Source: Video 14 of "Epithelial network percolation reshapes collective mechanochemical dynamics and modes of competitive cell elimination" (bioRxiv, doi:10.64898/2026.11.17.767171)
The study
The authors mix control MDCK cells (dog kidney epithelium, treated with DMSO and washed) with MDCK cells whose DNA was damaged by 1 h of mitomycin C, then washed. They follow the mixed layer by live imaging and ask how the two populations interact and what ERK signalling does in it.

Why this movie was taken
It is an acute stimulation test. Recombinant EGF (100 ng/mL), used to activate ERK, is added to an early-stage co-culture during filming. Control cells express Lifeact-mCherry, which labels F-actin (orange; brightest areas yellow to white). Damaged cells carry no actin label, so their bodies look black and only their nuclei show; dark areas around blue nuclei are therefore not necessarily empty. Nuclei are shown by CFP (blue). Single panel, confocal; the optical plane is not stated. The printed clock runs from -56 to 220 min, about 4 min per frame over 70 frames; time 0 is EGF addition. Scale bar 20 µm.

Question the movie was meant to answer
Do the shape, edges and F-actin of the control cells where they meet damaged cells differ before and after EGF, and if so, how?

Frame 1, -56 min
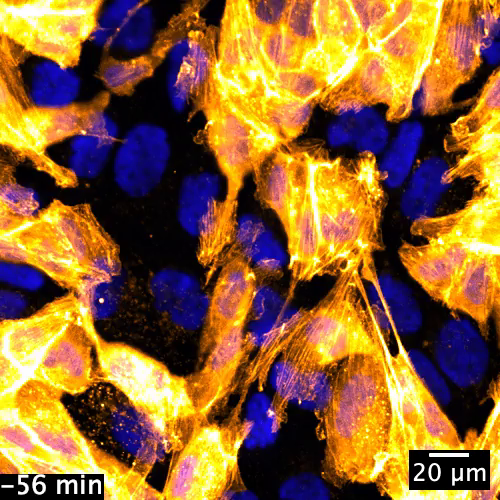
This is a mosaic epithelium in which control MDCK cells share the substrate with neighbours whose DNA was crosslinked by mitomycin C. MDCK cells normally join through cadherin junctions tied to actin. At a free or mismatched border, Arp2/3-branched actin can push out lamellipodia while actomyosin bundles pull the edge taut, and the balance decides whether a cell spreads or holds its ground. EGF, due in about an hour, could shift that balance: in other work, EGFR signalling activates ERK and also Rac and PI3K, all of which can promote protrusion, whereas strong myosin activity can instead retract the edge (reviewed in PMC9573968). Lifeact reports the actin outcome, not ERK activity itself.

For now the control cells form a broad upper sheet plus compact islands and strands, with damaged cells, seen only by their nuclei, filling at least part of the unlabelled space between. Thick actin bundles cross the islands and stress fibres run through individual cells, suggesting a contractile state. Their borders are uneven: some are concave, some ruffle in small patches, and thin fibrous actin sheets already overlap several damaged nuclei, so protrusion exists before stimulation. Slender strands linking the central island to cells below it are probably stretched contacts or retraction fibres. Many damaged nuclei look large, consistent with arrest without division. One frame cannot show which borders are advancing.

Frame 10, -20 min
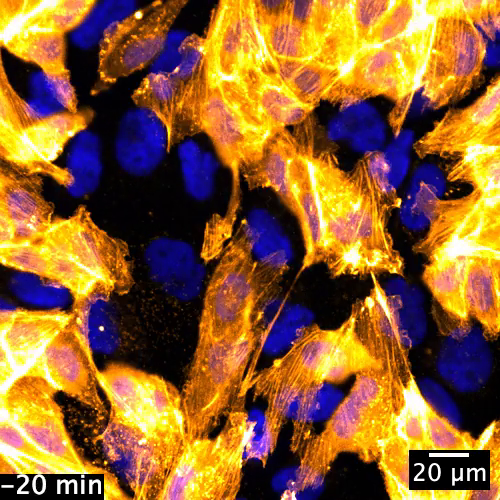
Before any EGF is present, the control cells are already cycling between protrusion and contraction, so the baseline is motile without a uniform advance. The upper island sends a broad, fibre-filled sheet from its flank toward a damaged nucleus by about -40 min, then withdraws that front after -32 min and redirects protrusion sideways onto other damaged cells. This fits local Arp2/3-driven extension followed by myosin-driven retraction, probably with weak or short-lived adhesion.

The central island loses most of its links to the cells below: by -40 min the lower cell's tip has pulled away, leaving thin, straight strands, which supports the stretched-contact reading. F-actin concentrates at the island's lower corner, probably where tension is focused. Elsewhere, control lamellae extend over or under damaged nuclei, which themselves shift and change outline. Protrusion or overlap alone therefore cannot be credited to EGF later; a more synchronous or sustained change would be needed.

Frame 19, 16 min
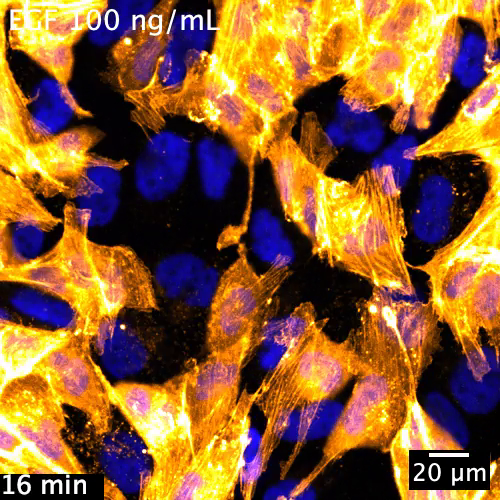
By 16 min after EGF, the control cells still show a mix of advance and withdrawal, so a synchronous response is not yet evident; their borders move about 9 µm/h, within the pre-EGF range. In other growth-factor-stimulated cells, ERK activity at the cell edge peaks about 5 min after stimulation (PMC9573968), but here much of the remodelling starts earlier. The sheet over the left-hand damaged nucleus begins as a ruffle at -8 min and is broad by 0 min. The cell below it keeps extending, and by 16 min it has a flatter, straighter-edged fan plus an upward arm reaching that nucleus.

The central island loses its ruffled, F-actin-rich lower edge and stretches downward with aligned stress fibres, while the cell beneath spreads a fibrous sheet to meet it, probably re-forming contact. On the right, a lamella uncovers a damaged nucleus around 0 min, leaving a smooth, concave border that suggests tension and actin-positive specks where it lay. From 12–16 min the upper control sheet also draws back above the upper-right damaged nucleus, opening a dark gap beneath it. Brief ruffles near the upper island at 4–16 min could reflect EGF, but resemble baseline. The field shifts by about 3 µm at addition, so I judged movement relative to neighbours.

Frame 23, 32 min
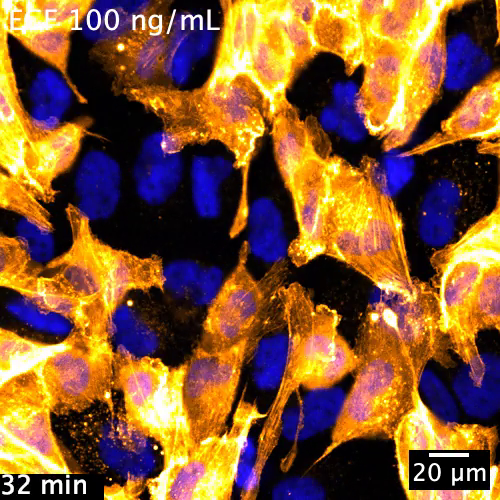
The control cells now shift from fibre-filled sheets toward curled, punctate ruffles at several separate borders, and at the same time the upper control sheet starts to part. From about 20 to 32 min, ruffles form along the lower edge of the upper island, at the central island's upper and lower corners, on the left-hand fan and on a cell below. The central island also loses many of its thick fibres, keeping mainly those along its right flank. EGFR-driven Rac and PI3K activity that favours branched actin over contractile bundles would fit, but Lifeact cannot show which pathway acts, and baseline ruffling remains a partial alternative.

Ruffling does not mean net advance here; the upper right shows net withdrawal. Around the upper-right damaged nucleus the upper sheet retreats behind a bright actin arc, and control-cell cover of that quarter of the field falls from about 72% before EGF to 57%, probably through local contraction and cells drawing away together. Elsewhere gains and losses balance: the upper island's flank spreads downward, yet lamellae uncover damaged nuclei on the left and lower centre, and the left fan narrows. The central island's lower contact holds, supporting re-formed adhesion.

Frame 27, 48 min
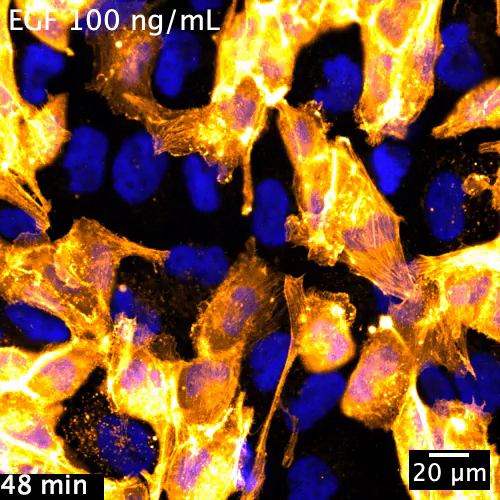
The control cells stay in the ruffling state, and the ruffles now prove mobile and short-lived, with tails retracting in parallel. Their borders now move about 12 µm/h, compared with roughly 9 µm/h before EGF. On the upper island, the curl over one damaged nucleus brightens at 36 min, narrows to a tip and withdraws by 44 min, leaving converging stress fibres; meanwhile a bright ruffle builds further along that edge and reaches the next damaged nucleus. This looks like branched-actin protrusions collapsing into contractile, probably adhesion-anchored bundles, then restarting nearby.

Shape changes follow. The left-hand cell's upward arm gives way to a rounded lamella while its side arm tapers, and a lower-left cell pushes ruffled lamellae over a damaged nucleus. On the right, a cell loses its curved actin arc and spreads to the central island's lower tip, while two other cells pull in long tails. The upper sheet keeps parting: a smooth arch now separates the upper island from the strand to its right, with a damaged nucleus lying in the gap. EGF-enhanced turnover would fit, but smooth, concave borders around the two upper damaged nuclei argue against uniform loss of tension or general advance.

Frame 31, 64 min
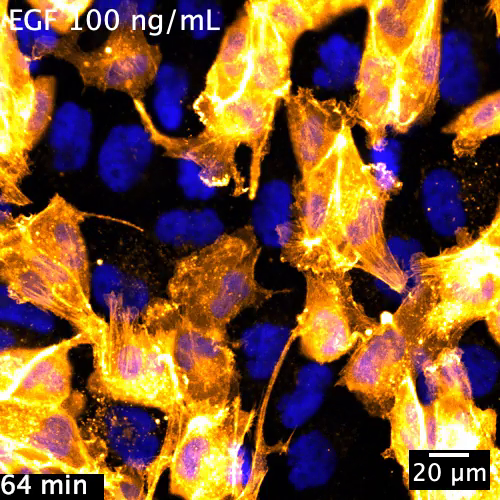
The control cells now turn ruffling into new contacts with one another, while their older arms thin out. The central island's ruffled lower edge and the cell beneath it extend toward each other, meet at about 56 min and are joined by a continuous neck at 64 min. The island's upper tip also widens into a ruffled lamella that reaches the strand to its right. Branched-actin protrusion followed by cadherin adhesion would fit, although no junction marker is present.

Retraction runs in parallel. The sheet linking the upper-left cell to the upper island narrows to a bright, taut-looking tether, and the left cell's side arm leaves a damaged nucleus as a thin fibre, so actomyosin is probably still pulling. Ruffled lamellae extend over damaged nuclei beside the central island and at lower right. One previously smooth, concave border on the upper island starts to ruffle by 64 min, while the arch to its right stays smooth. This weakens my case for persistent tension at the first border; a delayed EGF effect is possible, but unproven.

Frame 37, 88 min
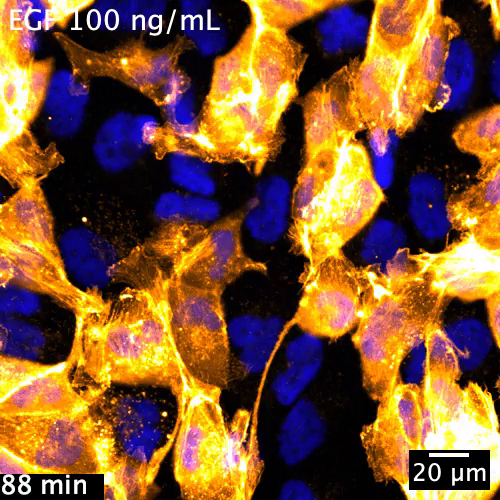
The central island now lets go of its last strongly stretched attachment and rounds up, so the control cells are rearranging their contacts rather than advancing together. Its fibre-filled right tail shortens from 68 min and is gone by 76 min, uncovering a damaged nucleus and leaving a smooth flank by 88 min. Loss of an adhesion followed by actomyosin recoil would fit. The neck to the cell below narrows but holds, and the island's upper end broadens against the neighbouring strand, which supports adhesion between control cells.

The upper island redirects again: a ruffle crosses a damaged nucleus at 72–76 min, the tether to the upper-left cell is lost by about 80 min, and the lower sheet folds into a sideways foot. New ruffles also form on the outer flank of the upper-right strand and on the far-right cells. EGF may be sustaining this turnover, but damaged nuclei are still both covered and exposed, with no net takeover evident.

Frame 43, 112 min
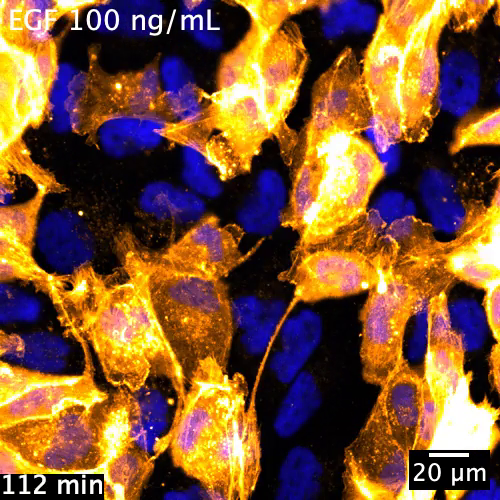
The control cells now spread from their mutual contacts, and the junction zone below the central island becomes the clearest site of gain. The rounded cell there extends a ruffled lamella from its upper side from 92 min and flattens by 108–112 min, while its neighbour fans out beside it. The narrow neck becomes a broad, fibre-laced sheet reaching a damaged nucleus, which fits adhesion between control cells, although overlap of sheets would look similar and its durability cannot be judged yet. Arp2/3-driven spreading anchored by those contacts would fit. The same cell keeps its smooth lower edge and long tail, so protrusion is polarised rather than cell-wide.

Elsewhere, the upper-left cell draws in its long arm by about 100 min, then respreads sideways and probably regains contact with the upper island. Its lower lamella overlaps a damaged nucleus at 100–108 min, but by 112 min withdraws to a concave actin arc, suggesting contractility quickly replaces protrusion. EGF may sustain this cycling, yet exposure of damaged nuclei still argues against uniform advance.

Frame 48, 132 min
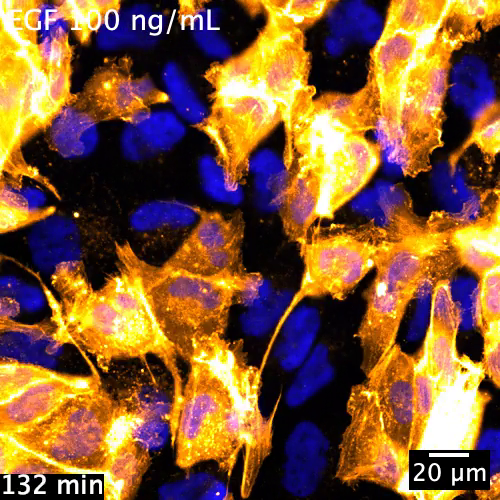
The control cells keep trading contacts, and protrusion in one part of a cell now often accompanies retraction in another. The upper-left cell separates from the upper island by 116 min as the island pulls in its sideways foot. It then withdraws from the damaged nucleus on that side while a thin lamella broadens over the one opposite, and its concave actin arc breaks into ruffles by 132 min. Local switching between Rac–Arp2/3-driven protrusion and actomyosin tension would fit.

The upper island sends a tapered, ruffle-tipped foot onto another damaged nucleus. The central island draws in its pointed top and broadens against both upper neighbours. The island's brightest cell now holds the cell below by only a few strands, while a dimmer cell at the island's lower left reaches down beside it, so the contact is probably passing from one cell to its neighbour. A lower-left cell also withdraws, leaving retraction fibres, whereas the lower-right cells spread fibrous lamellae. EGF may sustain this turnover, but the coverage remains mixed.

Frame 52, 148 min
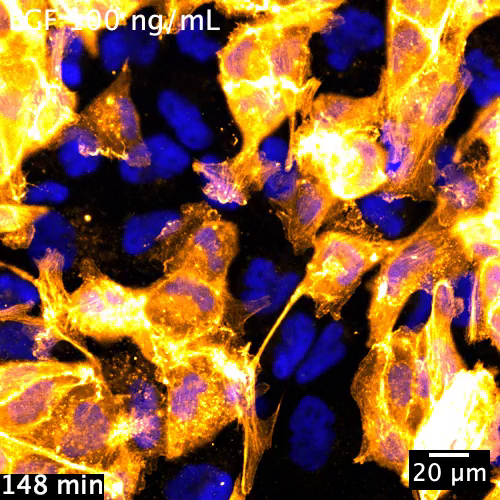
The control cells now convert narrow feet into broad, ruffling fronts, but each gain is anchored by a cell body or contact that is being pulled in. The upper island's tapered foot rounds up over a damaged nucleus at 136 min, splits into two ruffled lobes by 140 min and becomes a fibre-laced fan by 148 min. Behind it, the stalk narrows and the flanks turn smooth, so probably branched actin drives the tip while actomyosin tightens the rear. The mid-left cluster likewise sends a curling lamella onto the damaged nucleus above it from 140 min, while the upper-left cell draws in its side arm and keeps ruffles along its lower edge. The upper-right strand spreads a fibrous lamella, and control-cell cover of that quarter of the field rises from about 66 to 77%.

The central island's brightest cell lets go of the cell below at about 140–144 min, but the island keeps hold through its dimmer lower-left cell, whose tip and thin ruffled lamella stay against it. Beside them a sheet recedes from a damaged nucleus, leaving a concave border, and lower-centre cells close the gap between them. EGF-supported protrusion remains plausible, but it is still local and reversible.

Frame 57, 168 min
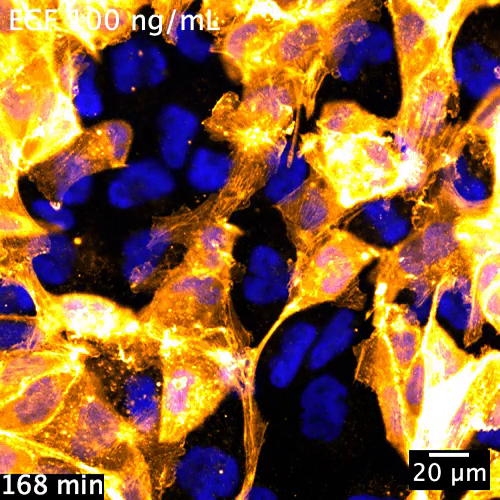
The upper island's foot now becomes a bridge to the mid-left cluster, broadened by protrusion while its nucleus stays behind. The foot and the cluster's curling lamella meet by 152–156 min, while the stalk is still thin. From 160 min a rounded, F-actin-rich, ruffling lobe swells where the stalk leaves the island and spreads sideways, and by 168 min the bridge is broad and filled with aligned stress fibres. The nucleus above that lobe hardly moves, so cytoplasm and actin probably fill the stalk before any translocation of the cell body. A new adhesion bearing load would explain the aligned fibres, although without a junction marker overlap could pass for attachment.

The central island's dimmer cell is nearly parted from the cell below at 152–156 min, then the two press together along a wider front by 164 min. The upper-left cell draws in its upper tip and lengthens against the neighbouring island. Its lamella covers a damaged nucleus at 152–160 min, then its lower border becomes a smooth, concave arc with only a small ruffled tip. Control cells also uncover a lower-left damaged nucleus, and the lower-right group pulls in its flank. EGF may be sustaining contact-guided motility, but tension still shapes many borders with damaged cells.

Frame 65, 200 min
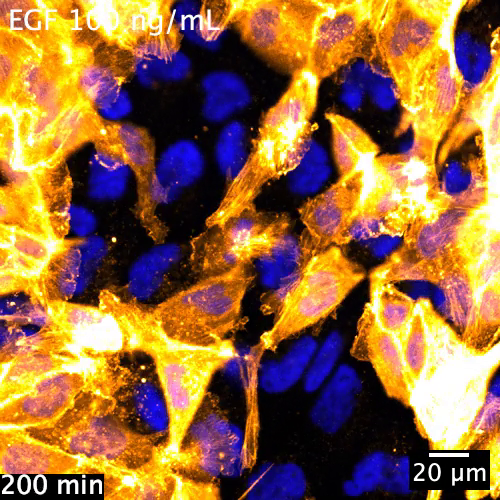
The control cells now narrow the new bridge into a spindle, while the control sheet at the left margin advances. The upper island's foot briefly fans out at 172 min, then loses that side lamella by 180 min and stretches into a stress-fibre-filled spindle, joined to the island by a tapering neck. Its lower end draws in side branches to a point at the mid-left cluster, so tension shapes the bridge soon after contact forms. A ruffle still builds on its flank, over a damaged nucleus.

The left sheet's front moves inward by about 15 µm, sending lamellae over damaged nuclei at its edge and merging with the upper-left cell, which sends down a long, ruffle-tipped arm. Damaged nuclei ahead of it shift toward the spindle, perhaps displaced, although their own migration could do this. The cluster's uppermost cell spreads a round lamella over another damaged nucleus. The cell below the central island shortens its tail, and from 188 min its broad contact with that island narrows; the fibrous strand beneath withdraws its lower end. EGF may sustain this protrusion–contraction cycling, but smooth concave flanks persist.

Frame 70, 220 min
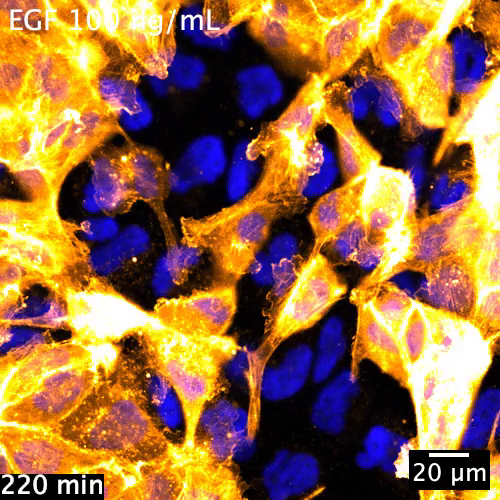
By 220 min the control cells are still cycling between ruffling and contraction, with stretched cells and narrow necks in the middle and a sheet pressing in from the left. The upper-left cell thins its arm to a taut strand by 208 min. The arm's tip catches over a damaged nucleus and spreads into a ruffled pad, while the body fans over another and its link to the left sheet shrinks to a thread. This probably combines Rac–Arp2/3 protrusion at each end with actomyosin tension between them. The left sheet keeps lamellae over damaged nuclei along its front.

The spindle's pointed end reopens into a ruffled front from 208 min, so its tension was only a passing phase. The central island's existing contact with the cell below thins to a few strands, while its ruffled right side becomes smooth and rounded by 220 min. The lower-right group withdraws a lamella, leaving a concave edge.

Compared with baseline, control-cell borders remain more mobile, at about 12 versus 9 µm/h, and several cells look elongated, whereas bright curled ruffles occupy no larger share of the border than before EGF. That fits EGF-enhanced motility, but without an unstimulated time control or ERK readout, causation stays unproven, and no uniform advance appears.

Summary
Control MDCK cells share a layer with mitomycin-damaged neighbours. Their borders probably reflect a balance between branched-actin protrusion, actomyosin tension and adhesion, which EGF can shift through Rac, PI3K and ERK. Before EGF (-56 to 0 min), the control cells formed an upper sheet and mostly compact, stress-fibre-rich islands and strands, and already extended and withdrew fibrous lamellae over or under damaged nuclei. No immediate synchronous response followed addition. From about 20 to 32 min, curled, punctate ruffles appeared at several borders, the central island lost many thick fibres, and the upper sheet began to part around a damaged nucleus. Control-cell cover of the field fell from about 64% to 56% by 52 min, mostly along the upper and right margins, then recovered to 68% by 220 min, helped by a sheet advancing from the left margin; the middle of the field changed little. Control cells remade contacts: the central island joined the cell below at 56–64 min, its brightest cell let go at about 140–144 min while a neighbouring island cell kept the contact, and that contact had thinned to strands by 220 min. The upper island's foot fanned out at 148 min, bridged to the mid-left cluster, then became a spindle by 200 min.

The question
The movie answers partly. The clearest difference after EGF is mobility: control-cell borders moved 8.7 ± 0.8 µm/h before, about 9 in the first 20 min, and about 12 from 40 min to the end. Thick stress fibres thin in some cells, and compact islands give way locally to stretched cells, feet and narrow necks. Compare -56 and -20 min with 32, 48, 148 and 220 min. Ruffles change form and place, but the share of border carrying a bright rim does not rise, whereas it roughly doubles in the companion movie of this paper in which TPA is added. The first net change was local withdrawal, and later gains were regional: smooth, concave borders and strong bundles persist. In other work, bath EGF gives transient ERK activation and promotes leader-cell migration in MDCK cells lacking their own EGFR ligands (PMC8548211). Baseline motility, a single field, cells crossing its margins, and the absence of a vehicle control or ERK readout prevent firm attribution to EGF or ERK. Damaged-cell edges are unlabelled, so true displacement cannot be measured.

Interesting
1. Lifeact-positive specks lie in dark areas around damaged nuclei, at lower left throughout the movie and around a right-hand nucleus soon after a lamella uncovered it (4–20 min). That timing favours membrane left by retracting control cells, but uptake by damaged cells is possible. I am confident of the specks, less of their origin. Label damaged-cell membranes and lysosomes, and image in 3D.

2. Damaged nuclei shift and change outline; some ahead of the left sheet moved about 20 µm inward between 172 and 220 min, and several look lobed or closely paired by 220 min. Control cells may push or compress them, but migration, damage-induced nuclear abnormality or multinucleation could explain this. Confidence is low to moderate. Track nuclei with lamin and membrane markers, with damaged-only cultures and myosin inhibition as comparisons.

3. Control islands partly open into cells linked by thin, actin-rich necks, and a contact can pass from one island cell to its neighbour without being lost. This resembles early scattering, with weakened but not lost cadherin adhesion. I am moderately confident of the rearrangement, less of its cause. Image E-cadherin with vehicle, EGF, and EGF plus MEK or EGFR inhibitor.

